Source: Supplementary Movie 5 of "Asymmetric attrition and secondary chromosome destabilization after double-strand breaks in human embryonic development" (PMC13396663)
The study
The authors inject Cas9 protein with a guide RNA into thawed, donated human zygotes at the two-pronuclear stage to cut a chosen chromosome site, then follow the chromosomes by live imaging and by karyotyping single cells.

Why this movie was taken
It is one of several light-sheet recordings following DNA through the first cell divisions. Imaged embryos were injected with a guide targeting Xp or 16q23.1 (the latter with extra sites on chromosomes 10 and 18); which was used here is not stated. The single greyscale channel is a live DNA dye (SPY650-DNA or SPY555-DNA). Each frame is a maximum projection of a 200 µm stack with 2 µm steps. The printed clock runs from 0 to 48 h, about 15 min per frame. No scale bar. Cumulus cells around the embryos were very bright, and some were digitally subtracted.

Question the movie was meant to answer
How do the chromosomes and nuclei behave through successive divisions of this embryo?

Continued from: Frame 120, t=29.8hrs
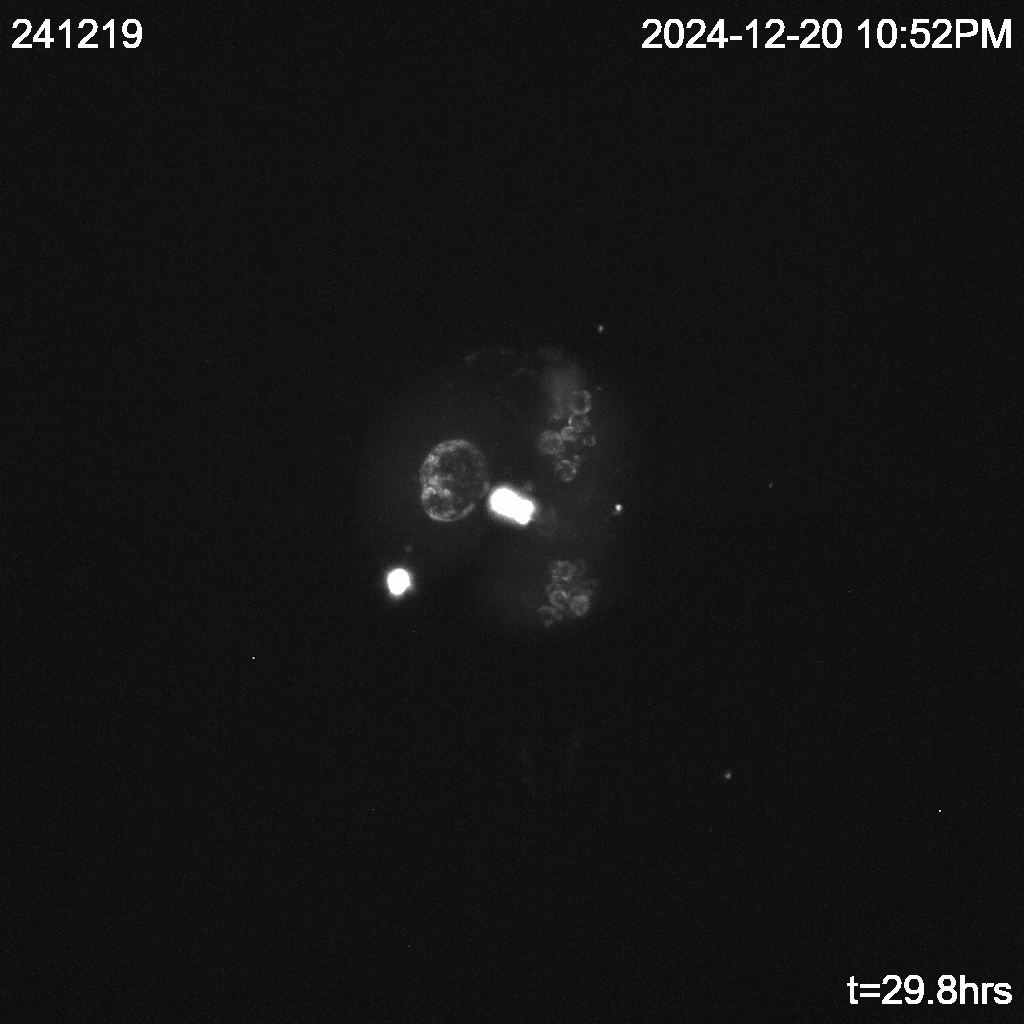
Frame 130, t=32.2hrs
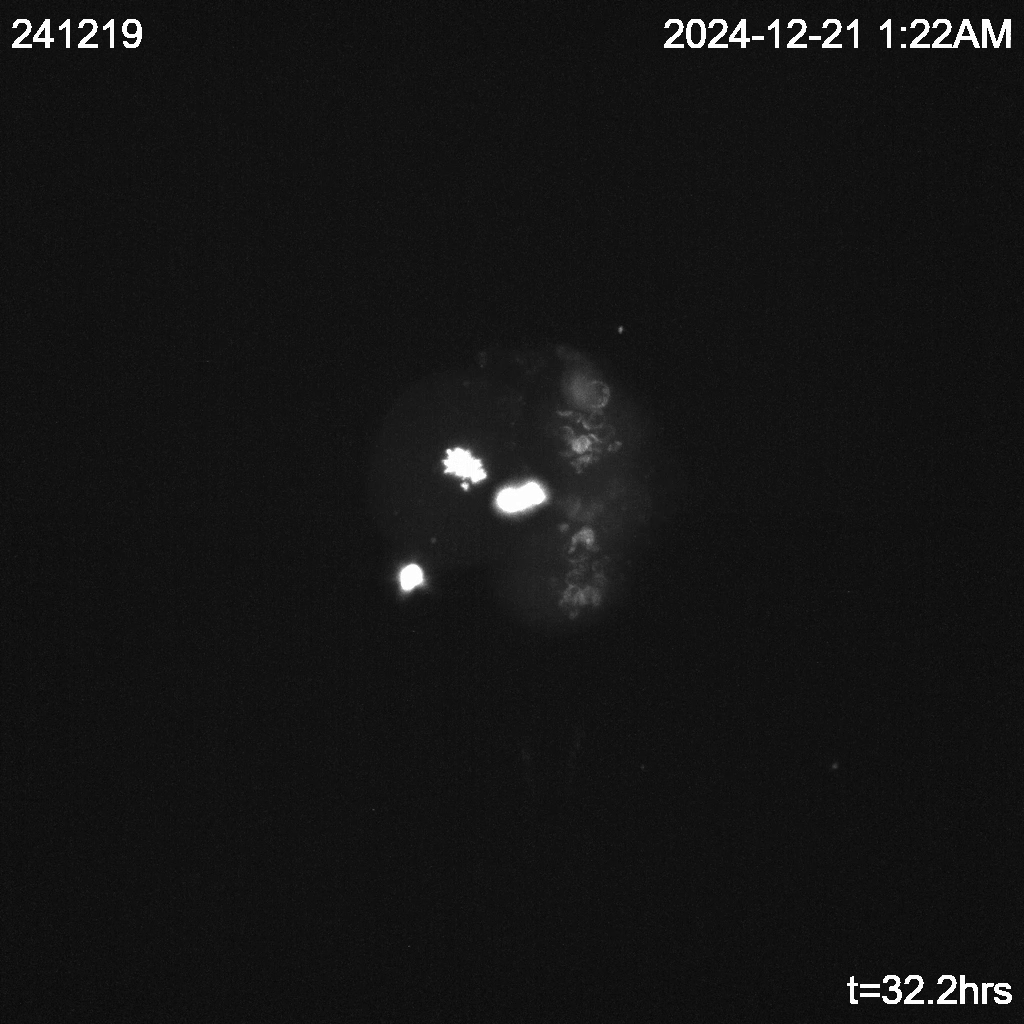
The mononucleate sister finally enters its second mitosis, about 21 h after first cleavage and 5 h after the multinucleate cell gathered its chromosomes. Its nucleus rounds up and shrinks slightly by 31.0 h, with evenly granular chromatin suggesting prophase. By 31.5 h the rim is gone and the DNA is a bright cluster of chromosome arms, as expected when CDK1 drives condensation and envelope breakdown. The cluster then elongates by 32.2 h, probably as a spindle begins aligning it. A small clump lies just off one side: perhaps an unaligned chromosome, but not identifiable as a Cas9 fragment.

The multinucleate cell's daughters do not recover. One body in the lower daughter crumples into a bright clump by 30.5 h, and from about 31.0 h many others become crescents and tangled strands, 2-2.5 h after anaphase. Renewed mitosis seems too early, so fragile envelopes may be collapsing or bodies fusing. One body near the upper cortex stays round and rimmed, so the compartments again respond unequally.

Between the two clusters, the blurred patch has become several faint bodies, and the embryo's edge bulges out beside them by 32 h. A third, deeper daughter holding its own chromosome set is therefore likely, though laggards enclosed in the midzone could look similar.

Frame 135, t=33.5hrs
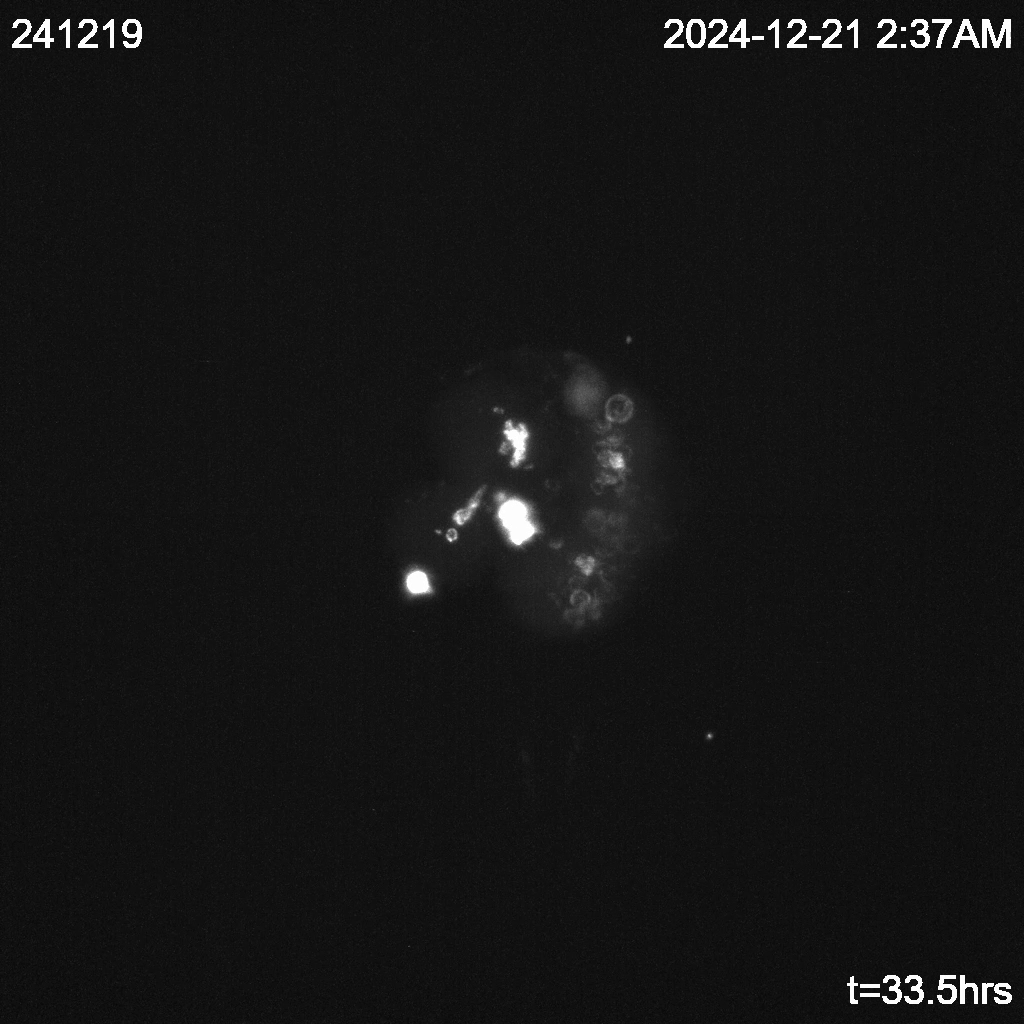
The mononucleate blastomere completes a rapid, uneven anaphase and cleaves, bringing the embryo to at least four cells. Its chromosomes stay clustered through 32.8 h, open into a rounded array of separate rods at 33.0 h, and split by 33.2 h into one ragged set and another already in two clumps. A spread like the one in its sister at 28.0 h thus again comes just before separation, favouring a tilted plate or early anaphase over arrest. From envelope loss to separation takes about 1.75-2 h.

By 33.5 h a furrow lies between the distant sets and the cumulus pair swings toward it, probably dragged by the cortex. One set is lumpy with a small outlying dot. The other is stretched, with a tail running toward the cleavage plane and a separate rimmed body beyond it, probably a micronucleus. Lagging chromatin, a bridge, or a third chromosome group hidden beside the bright cumulus pair could explain the tail; none shows a Cas9 break.

In the multinucleate cell's daughters, bright clumps persist while a few bodies look round and rimmed again, so the earlier crumpling was not uniformly terminal, though changed viewing angle may contribute. The blurred bodies between them remain.

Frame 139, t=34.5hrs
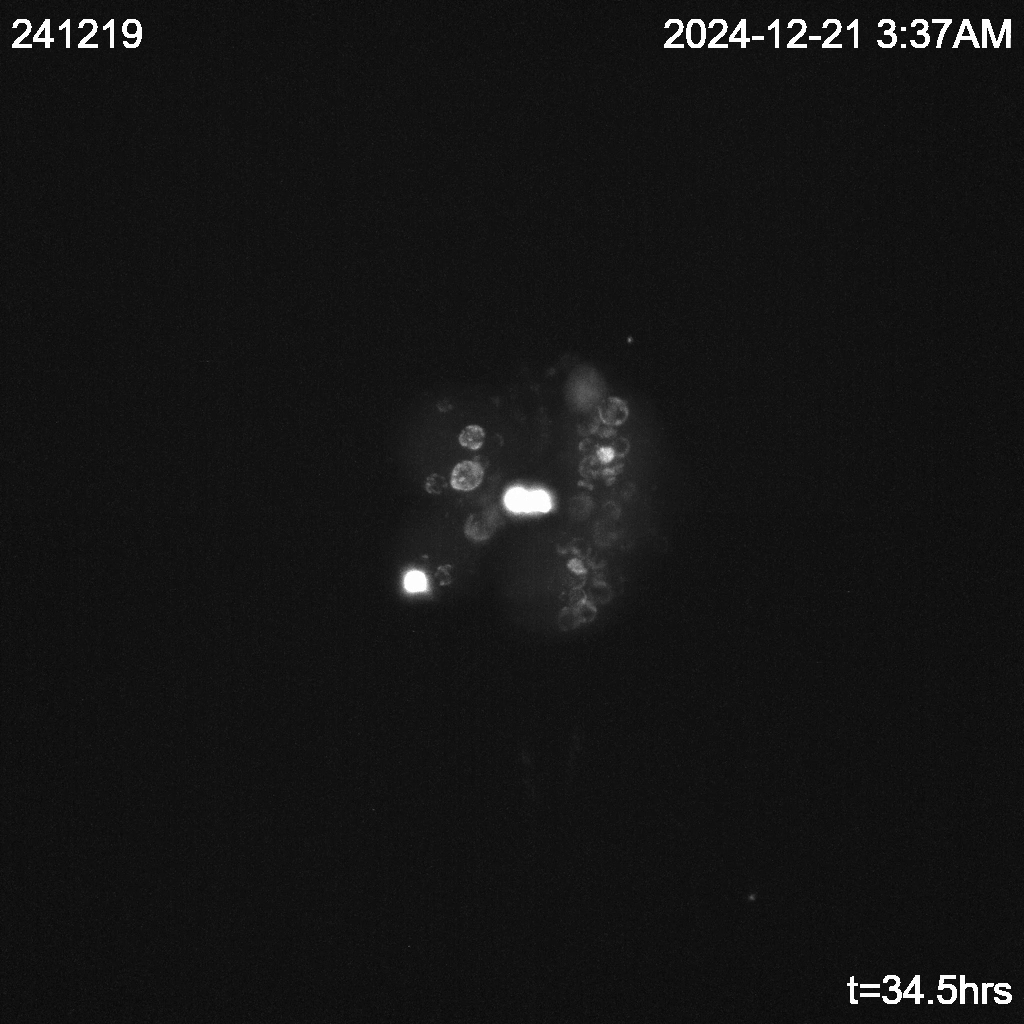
The daughters of the formerly mononucleate blastomere leave telophase and rebuild nuclei within about 30 min, but divide their DNA among several. The lumpy set swells into lobes by 33.8 h, then resolves into two rimmed nuclei of unequal size and a much smaller body, probably a micronucleus. The two nuclei touch until 34.2 h and stand apart by 34.5 h, so a single lobed nucleus is now unlikely. Envelopes probably closed around chromosome groups that had not packed together, so fragmentation now affects the lineage that had looked normal.

In the other daughter, the teardrop-shaped DNA rounds into one main nucleus by 34.0 h. Its tail does not simply retract: it leads to a blurred body that comes into view beside the cumulus pair at 34.0 h and stays against the nucleus to 34.5 h. The tail was therefore probably a bridge or trailing chromatin reaching a third, deeper DNA group, left in the midzone or sent to a third pole. The separate small body looks ring-like at 34.0 h, then becomes a small, irregular cluster; micronuclear envelope collapse is possible, as is a change of view.

The multinucleate cell's daughters keep one bright clump each, but more rounded rims emerge around them, supporting uneven recovery rather than renewed mitosis.

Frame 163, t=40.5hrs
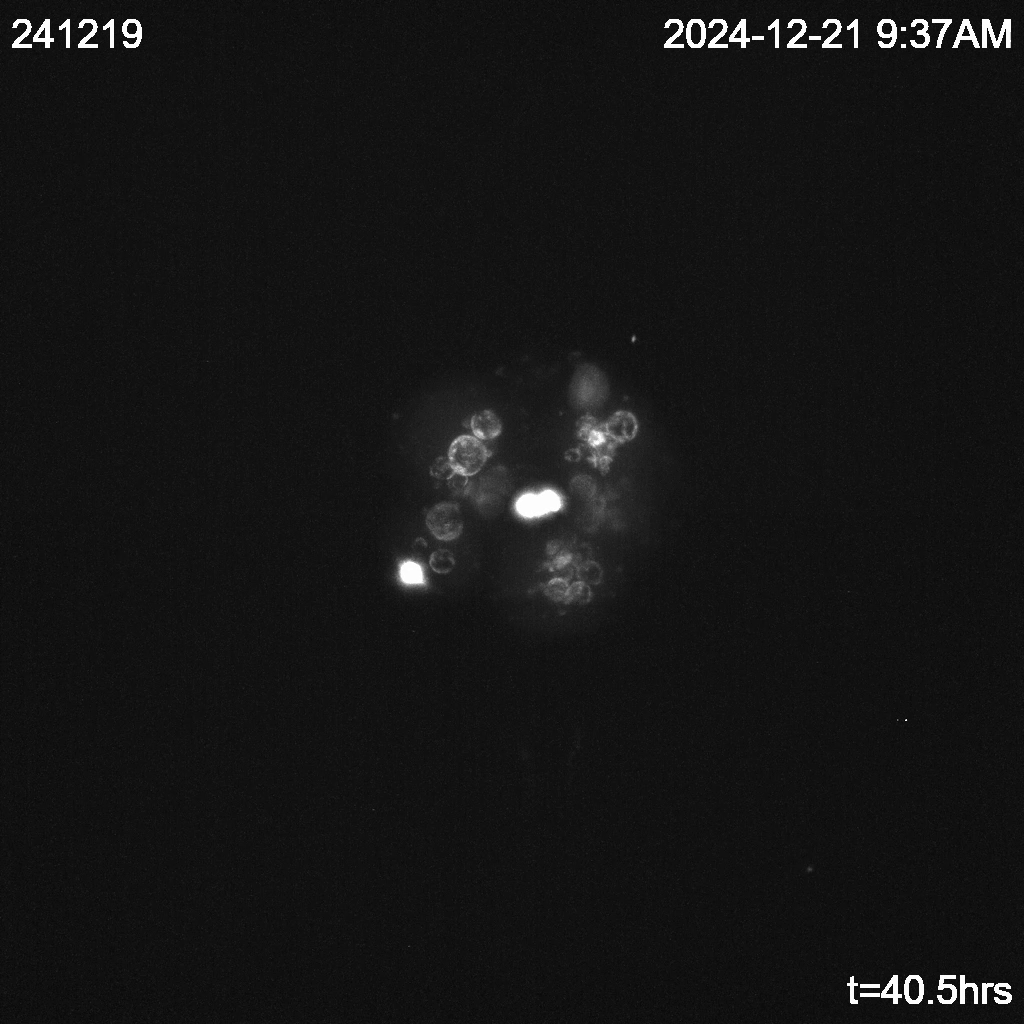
Most blastomeres remain in interphase for these 6 h, growing and gathering their nuclei without merging them. In one daughter of the later-dividing blastomere, the two main nuclei enlarge, probably through nuclear import, and draw back together by 40.5 h with smaller bodies beside them. Their rims stay separate, so this cell is multinucleate; microtubule motors pulling toward a shared centre could explain the clustering. In the other daughter, the main nucleus rounds up, with a pointed end at 37.5-38.5 h that later smooths. Its separate body becomes a small, rimmed sphere and enlarges, so my suggestion of micronuclear collapse now looks wrong.

The blurred DNA beside that nucleus separates from it by 38.5 h and swells into lobed bodies. A matching blurred cluster still lies between the early lineage's two daughters. Each second division has thus left a third nuclear cluster deep in the embryo, so both were probably tripolar, or left much chromatin in the midzone.

The early multinucleate cell's two clearer daughters still hold many bodies more than 10 h after anaphase. One keeps a bright clump beside a growing, intact nucleus; in the other the clump dims and spreads while rims sharpen. Some compartments thus recover, while others probably hold persistently compact, perhaps damaged, chromatin.

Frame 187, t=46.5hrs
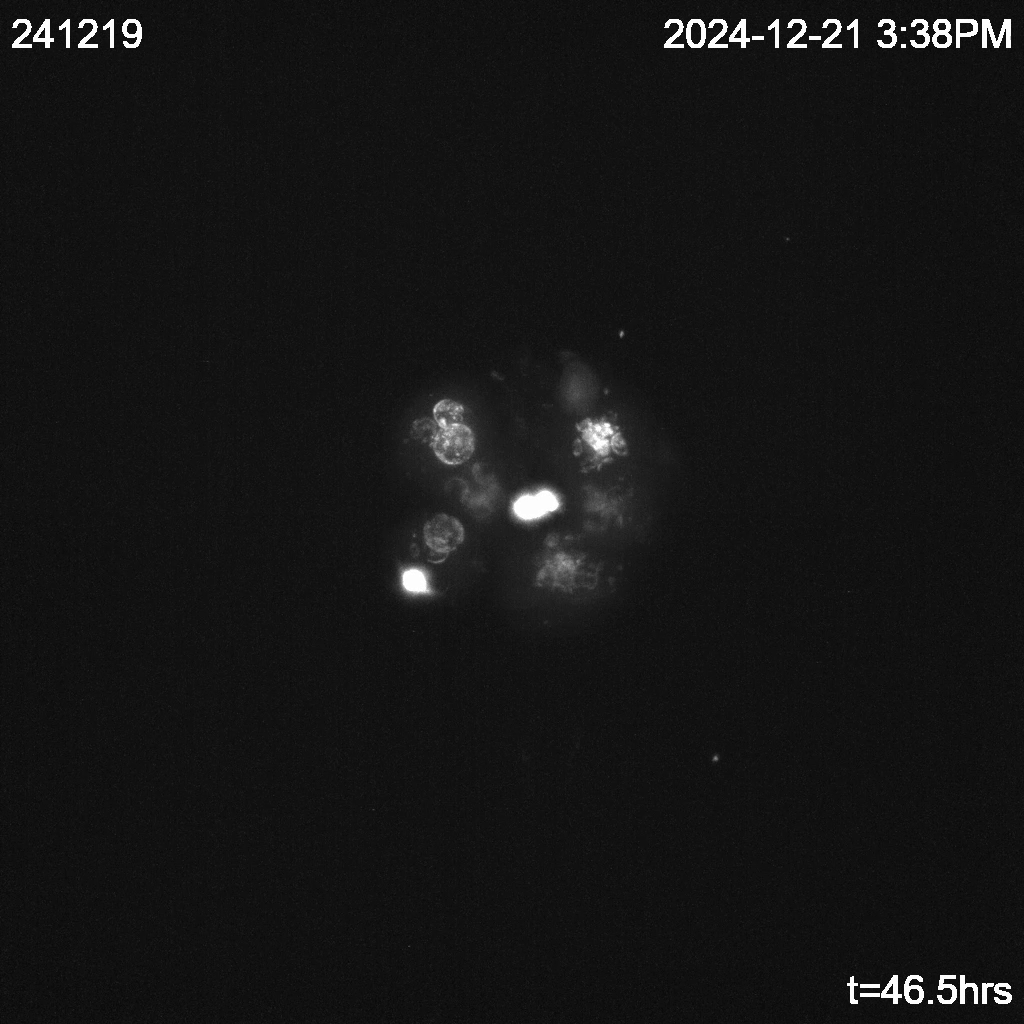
Two daughters of the early multinucleate blastomere lose most of their rounded nuclei and stay in a prolonged, disordered chromatin state. In one, the intact nucleus beside the bright clump shrinks and brightens at 40.8 h and is gone by 41.0 h, drawn into a bright tangle edged with loops. In the other, rims fade between 41.5 and 45 h into a dim, granular mesh. Mitotic entry fits the timing, about 12.5 h after anaphase and much like this lineage's previous interphase. Yet neither forms a clear plate or separates its chromosomes by 46.5 h. A slow, staggered condensation like their mother's is possible, but so is envelope collapse with abnormal chromatin compaction, especially as a few small rimmed outlines persist throughout.

The later-dividing lineage stays in interphase, with its main nuclei still rimmed. The two large nuclei in one cell press together without clearly merging; the smaller body in the other draws against its main nucleus and overlaps it.

The two blurred clusters, one in each lineage, persist as lobed or streaky DNA deeper in the embryo. With the four sharper clusters they make six groups, so more than four cells is likely, although the dye does not show all the boundaries.

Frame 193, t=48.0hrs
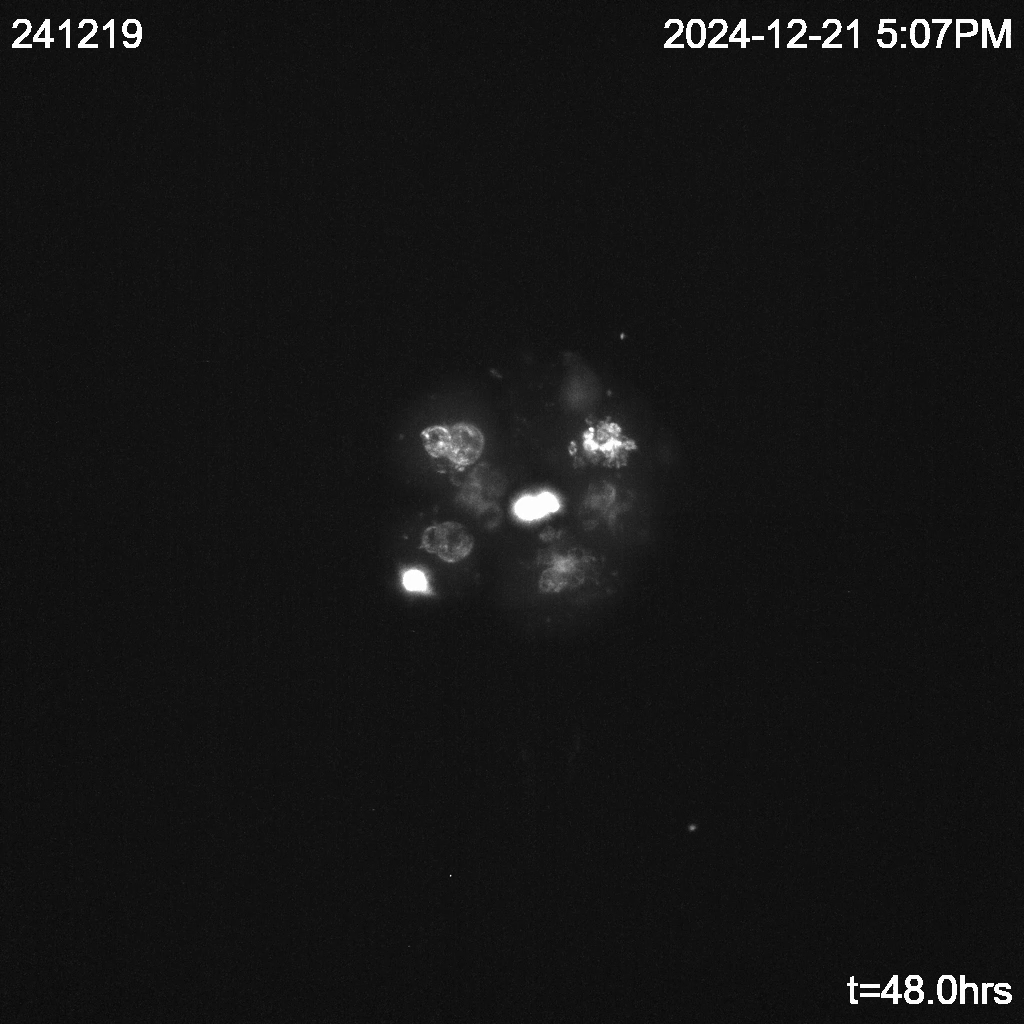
The embryo ends the recording with its two lineages in different states, and no clearly seen cell has restored a single nucleus. The later-dividing lineage stays in interphase about 14.5 h after anaphase. In one cell, the smaller main nucleus swings around the larger from above to beside it; in the other, the small body makes a similar move in the opposite sense. The opposing turns argue against whole-embryo rotation, so microtubule motors or cytoplasmic flow probably move them, and distinct rims show no fusion.

The early multinucleate lineage still shows no plate or anaphase. One daughter's bright tangle stays compact, with small ring-like bodies in and beside it by 48.0 h. In the other, rimmed bodies visible at 46.5-47.2 h persist in the granular mesh, and one stands out sharply at 47.8 h. Surviving compartments turning in and out of view are the simplest reading; envelopes reforming without segregation, as in mitotic slippage, remain possible. Either weakens a simple slow-prometaphase reading.

The blurred clusters look rounder and lobed, consistent with further multinucleate daughters at depth. None of this identifies a Cas9-cut chromosome.

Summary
A human zygote brings its two parental genomes onto one spindle, segregates them, and rebuilds nuclei around the daughter sets. Here the third step fails at once and the second fails afterwards. The paired DNA masses merge by 8.0 h, form a plate by 9.2 h and enter anaphase by 10.0 h; a one-sided furrow gives two cells by about 10.8 h. One blastomere forms a single nucleus. The other encloses its chromosomes in at least four rimmed bodies, clear by 15-16 h, probably because envelopes closed around unclustered chromosome groups. That cell condenses its nuclei out of step from about 22.5 h, pools the DNA at 26.5 h, then separates it with probable laggards at 28.2-28.5 h; its daughters fragment their nuclei again. The mononucleate sister loses its rim by 31.5 h and divides at 33.2-33.5 h, yet one daughter becomes multinucleate and the other probably carries a micronucleus. Each second division also leaves a third, blurred nuclear cluster deep in the embryo, so both were probably tripolar or left much chromatin behind. From about 41 h the early lineage's nuclei give way to tangled or granular chromatin, with no clear segregation by 48 h.

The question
The movie answers it well in outline. It matches the supplement's title for Movie 5, multinucleation and ensuing genome instability; the normal control is Movie 6, whose two-cell nuclei divide nearly together and mostly rebuild one nucleus per cell. Here one outwardly orderly first division (9.2-10.8 h) is followed by unequal nuclear rebuilding (18.0 h) and two asynchronous, disordered second divisions (28.0-29.8 h and 31.5-33.5 h). Six nuclear clusters are seen by 40.5 h, four sharp and two blurred. Projection overlap, cumulus glare and depth leave small fragments, bridges and the final cell number uncertain; four cells is a minimum and six is plausible. The dye cannot identify the cut chromosome, so none of these errors can be assigned to Cas9.

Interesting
1. Sister sets from one anaphase rebuild nuclei differently: one becomes a single nucleus, the other a cluster (10.5-18.0 h). In uncut human zygotes, spindle poles that lose focus in late metaphase, sometimes on one side only, are strongly associated with multinucleation (PMC11199590), which would fit one compact and one stretched set. The difference is fairly certain, the cause is not. Test: image spindle poles, lamin B1 and BAF in cut and uncut embryos.

2. The multinucleate cell shows condensing threads about 4 h before it gathers its chromosomes (22.5-26.5 h), against under 1 h in its sister. Yet from gathering to anaphase takes about 1.75-2 h in both cells, as in the first division. The delay therefore lies in staggered condensation and envelope loss, perhaps from uneven replication or import, rather than a visibly longer spindle phase. Confidence is moderate. Test: combine replication, CDK1 and nuclear-import reporters.

3. Both second divisions leave a third DNA cluster (from 28.8 h and 34.0 h). Tripolar spindles could cause this; in another study an arrested human embryo held six related cell clones, consistent with two tripolar mitoses (PMC5575028). Midzone laggards enclosed in one daughter are the main alternative. Confidence is moderate for the clusters, low for the cause. Test: follow the full image stacks with spindle-pole and membrane markers, then karyotype each cell.

